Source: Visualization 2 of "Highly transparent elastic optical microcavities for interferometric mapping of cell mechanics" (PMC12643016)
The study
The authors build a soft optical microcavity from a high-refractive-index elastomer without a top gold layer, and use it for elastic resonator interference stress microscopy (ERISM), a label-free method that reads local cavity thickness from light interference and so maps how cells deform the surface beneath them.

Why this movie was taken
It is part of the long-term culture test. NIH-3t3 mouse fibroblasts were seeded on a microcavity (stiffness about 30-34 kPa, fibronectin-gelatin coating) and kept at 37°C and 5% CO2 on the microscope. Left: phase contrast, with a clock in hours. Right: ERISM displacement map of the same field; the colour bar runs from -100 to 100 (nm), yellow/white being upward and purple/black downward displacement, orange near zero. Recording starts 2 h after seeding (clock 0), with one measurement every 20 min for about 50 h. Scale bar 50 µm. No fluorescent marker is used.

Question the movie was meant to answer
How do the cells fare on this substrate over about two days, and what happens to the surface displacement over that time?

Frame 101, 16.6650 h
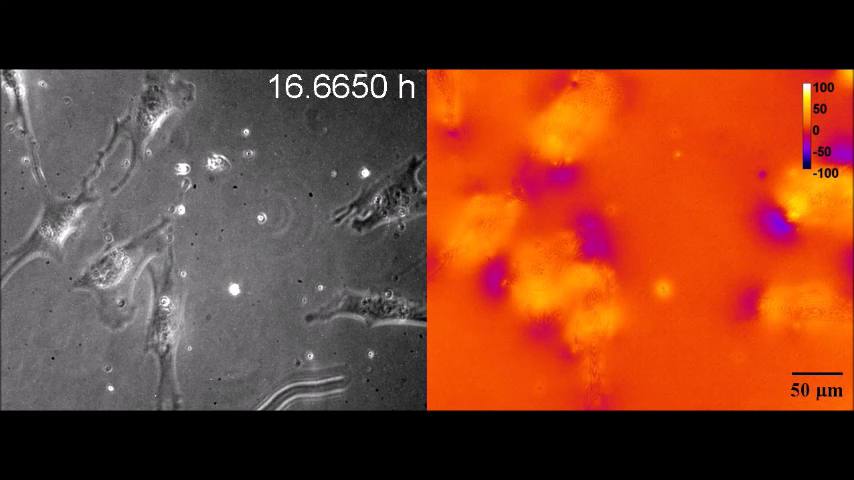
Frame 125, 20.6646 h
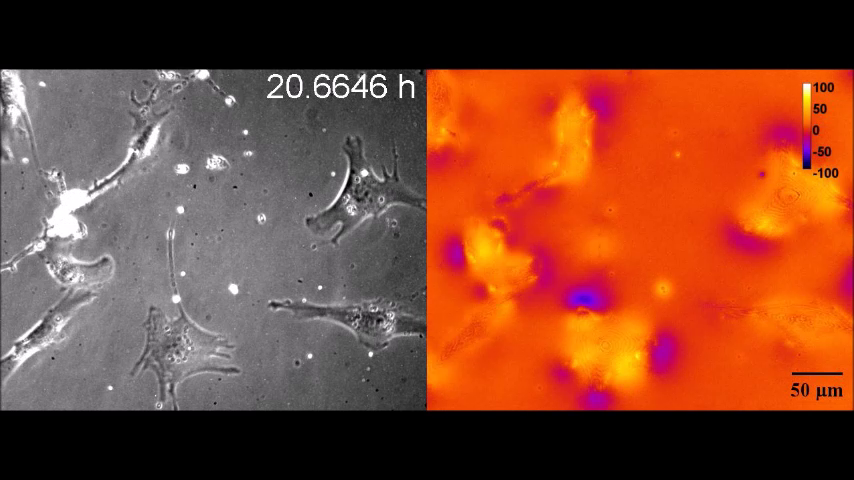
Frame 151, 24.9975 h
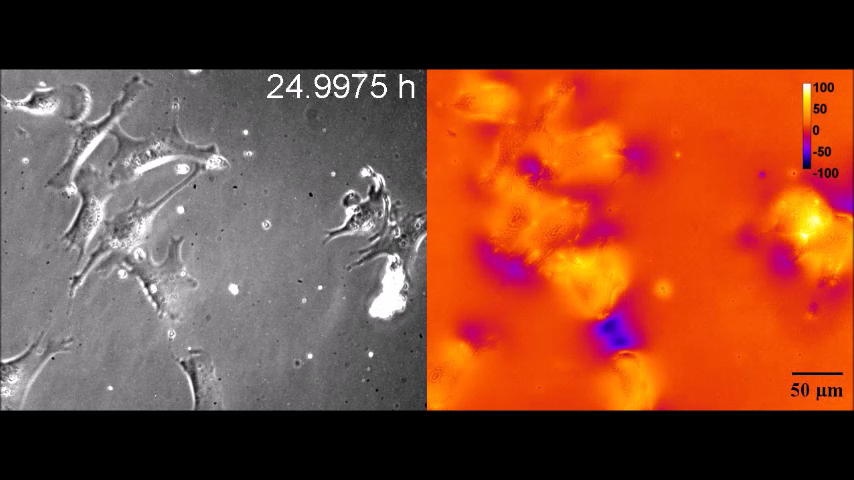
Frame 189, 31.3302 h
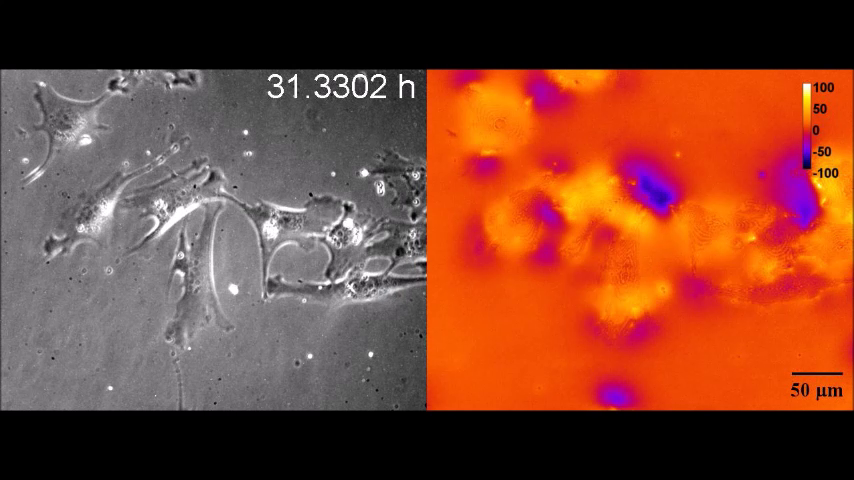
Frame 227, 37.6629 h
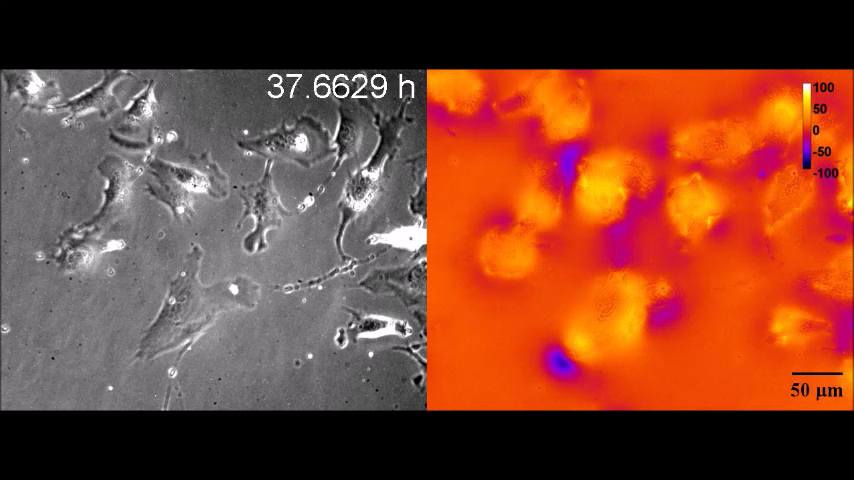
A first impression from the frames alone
Traction collapses before rounding, and in two cells the collapse follows a traction peak. Seen: the central cell carries its deepest depression at 22.7 h, has lost most relief by 23.0 h while still spread, and is round by 23.3 h. The fanned cell shows strong paired depressions at 33.3 h, loses most of its rise by 34.3 h and is round at 34.7 h. A third cell loses most of its rise within 20 min while still star-shaped. Established: adhesions shrink in G2 before rounding in some cell types. Inference: the last load may rise because fewer adhesions carry the same myosin tension just before letting go, so the map could announce mitosis tens of minutes ahead without a label. The peak-then-collapse order is newer than the collapse alone, but rests on two cells and 20-min sampling.

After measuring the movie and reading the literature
Dividing cells let go just before rounding up
In 10 of 12 dividing fibroblasts measured, most of the upward surface deformation under the cell was lost one 20-min scan before the cell looked round, but a force peak just before that loss was not a reliable feature, and cells that do not divide can lose their imprint too.

Two tests the peak claim needs could not be run: faster sampling with an adhesion or cell-cycle marker, and a clean rate of collapse in non-dividing cells. The test that could be run, aligned dividing cells against random ones, did not support a consistent peak.

A spread fibroblast raises the elastomer beneath it and depresses it at the edge. The reader saw this relief vanish before cells rounded, and in two cells thought the pull peaked first.

The collapse is real. The central cell falls from 91 nm at 22.7 h to 28 at 23.0 h and 6 when round at 23.3 h; the third cell is down to 18 nm at 21.0 h while still star-shaped. Aligned to the round frame, 12 of 12 measured cells in v002 and v001 have lost most of their relief, and 10 of 12 had lost over half one scan earlier; D and i gave no lead. Only 0.7% of control steps fall so steeply (below 0.4). Phase images follow each scan, so acquisition order does not create the lead. In v003, at 10-min scans, 4 of 6 cells viewed agree.

The lead is short and seldom hidden: 8 of 9 cells viewed enlarged are already retracting or narrowed, and F, G and H are partly bright, when relief goes. The fanned cell is contracted at 34.3 h, when its relief disappears.

The peak is not a rule. The central cell doubles its load just before release. The fanned cell was strongest at 32.7 h, four scans before its last strong scan. B, D, H, c and d show no final rise. The maximum lies in the last two scans in 4 of 12 dividing cells against 51 of 260 controls (p=0.21). Eight of nine comparisons give p between 0.08 and 0.67, and one gives 0.047 uncorrected. A small rise in a subset is not excluded.

Collapse is not specific to division: at least three cells contract to a bright spindle, lose their imprint and recover without dividing. The map alone therefore cannot announce mitosis, though how often it would mislead was not measured.

The best explanation is known mitotic de-adhesion. Adhesions disassemble in G2 before retraction (PMC6122981), and a review cites falling traction after S phase (PMC9406542). What is seen is the loss and its timing; the mechanism is inferred. The source text says only that cells continue to divide, and neither Fig. 3 nor the supplement's video notes align force to division. What is left as new is the ERISM timing in 12 cells, a modest addition. The idea of fewer adhesions under the same tension is untested and rests on one clear cell.

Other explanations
1. A true traction peak from fewer adhesions carrying the same myosin load. For: C clearly; f, and the poorly isolated i and k, end high; s peaks in its last scan before rounding and x shortly before; one of nine tests has p=0.047. Against: B, D, H, c and d have no final rise in P98; F peaks four scans early; 8 of 12 do not have their P98 maximum in the last two scans; eight of nine tests p>0.05. About 10-15% for even a subset.
2. Ordinary fluctuation of strong, motile cells noticed because it preceded a striking event. For: 20% of random controls have their maximum in the last two scans and a quarter exceed 1.25 times baseline in the last. Favoured for the two cited peaks, about 80%; C alone (2.0 times baseline) is above the control 90th percentile (1.52).
3. Contraction or detachment not specific to mitosis. Seen in at least 3 cells: 22.7 h, recovered at 23.0 h (row 67); 38.3 h and 43.3 h (K, L). Their rate was not measured, so the predictive value is unknown.
4. Optical or display artefact: under 5%. Relief goes before the cell is bright in 7 of 12, neighbours keep theirs, and the sampled map median stays within -2 to 0 nm. The refocus after 18 h predates the named events.

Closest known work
Nearest opened: PMC6122981 (Jones 2018; passages). Same: adhesion is dismantled in G2 before retraction and rounding. Differs: adhesion area by paxillin, over hours, no force.
PMC9406542 (review; passages). Same: states that traction falls during progression from S phase, citing Vianay 2018. That primary paper was not opened.
PMC7423972 (review; passages): adhesions disassemble at mitotic entry; cites Uroz 2018 for traction around mitosis in epithelial monolayers.
PMC7614879: seen in search only.
From memory, unchecked: Burton and Taylor 1997, traction in fibroblast division.
Left as new: an ERISM, label-free, 20-min timing of the loss in 12 cells. Eight searches found no traction peak just before mitotic release; a limited search.

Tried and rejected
- Automatic search for patches losing over 65% of relief in a scan: 75 of 934 in v002, 39 of 881 in v001. Most of those viewed were moving lamellae, edges or neighbours, so no rate of non-mitotic collapse could be given. The reader's refutation test (collapses equally common in non-dividing cells) therefore remains unanswered.
- Cells A, A2, E, J, K, b, g and k were left out of the statistics for crowding, edges, failed tracking or no division. i was kept although a neighbour overlaps.
- v003 was first read as if its panels were aligned, wrongly. Correlation showed the map magnified about 1.15 times (best zoom 0.86-0.88, r=0.49); it was re-read after correction. Qualitative only.
- The last strong scan was picked by eye, so single-step ratios (0.11-0.48 in 11 of 12) are partly circular; counts aligned to the round frame are preferred. Controls were chosen for visible relief in their last frame, which slightly favours late peaks in them, and may include unlisted divisions. With 12 cells a modest peak could be missed.

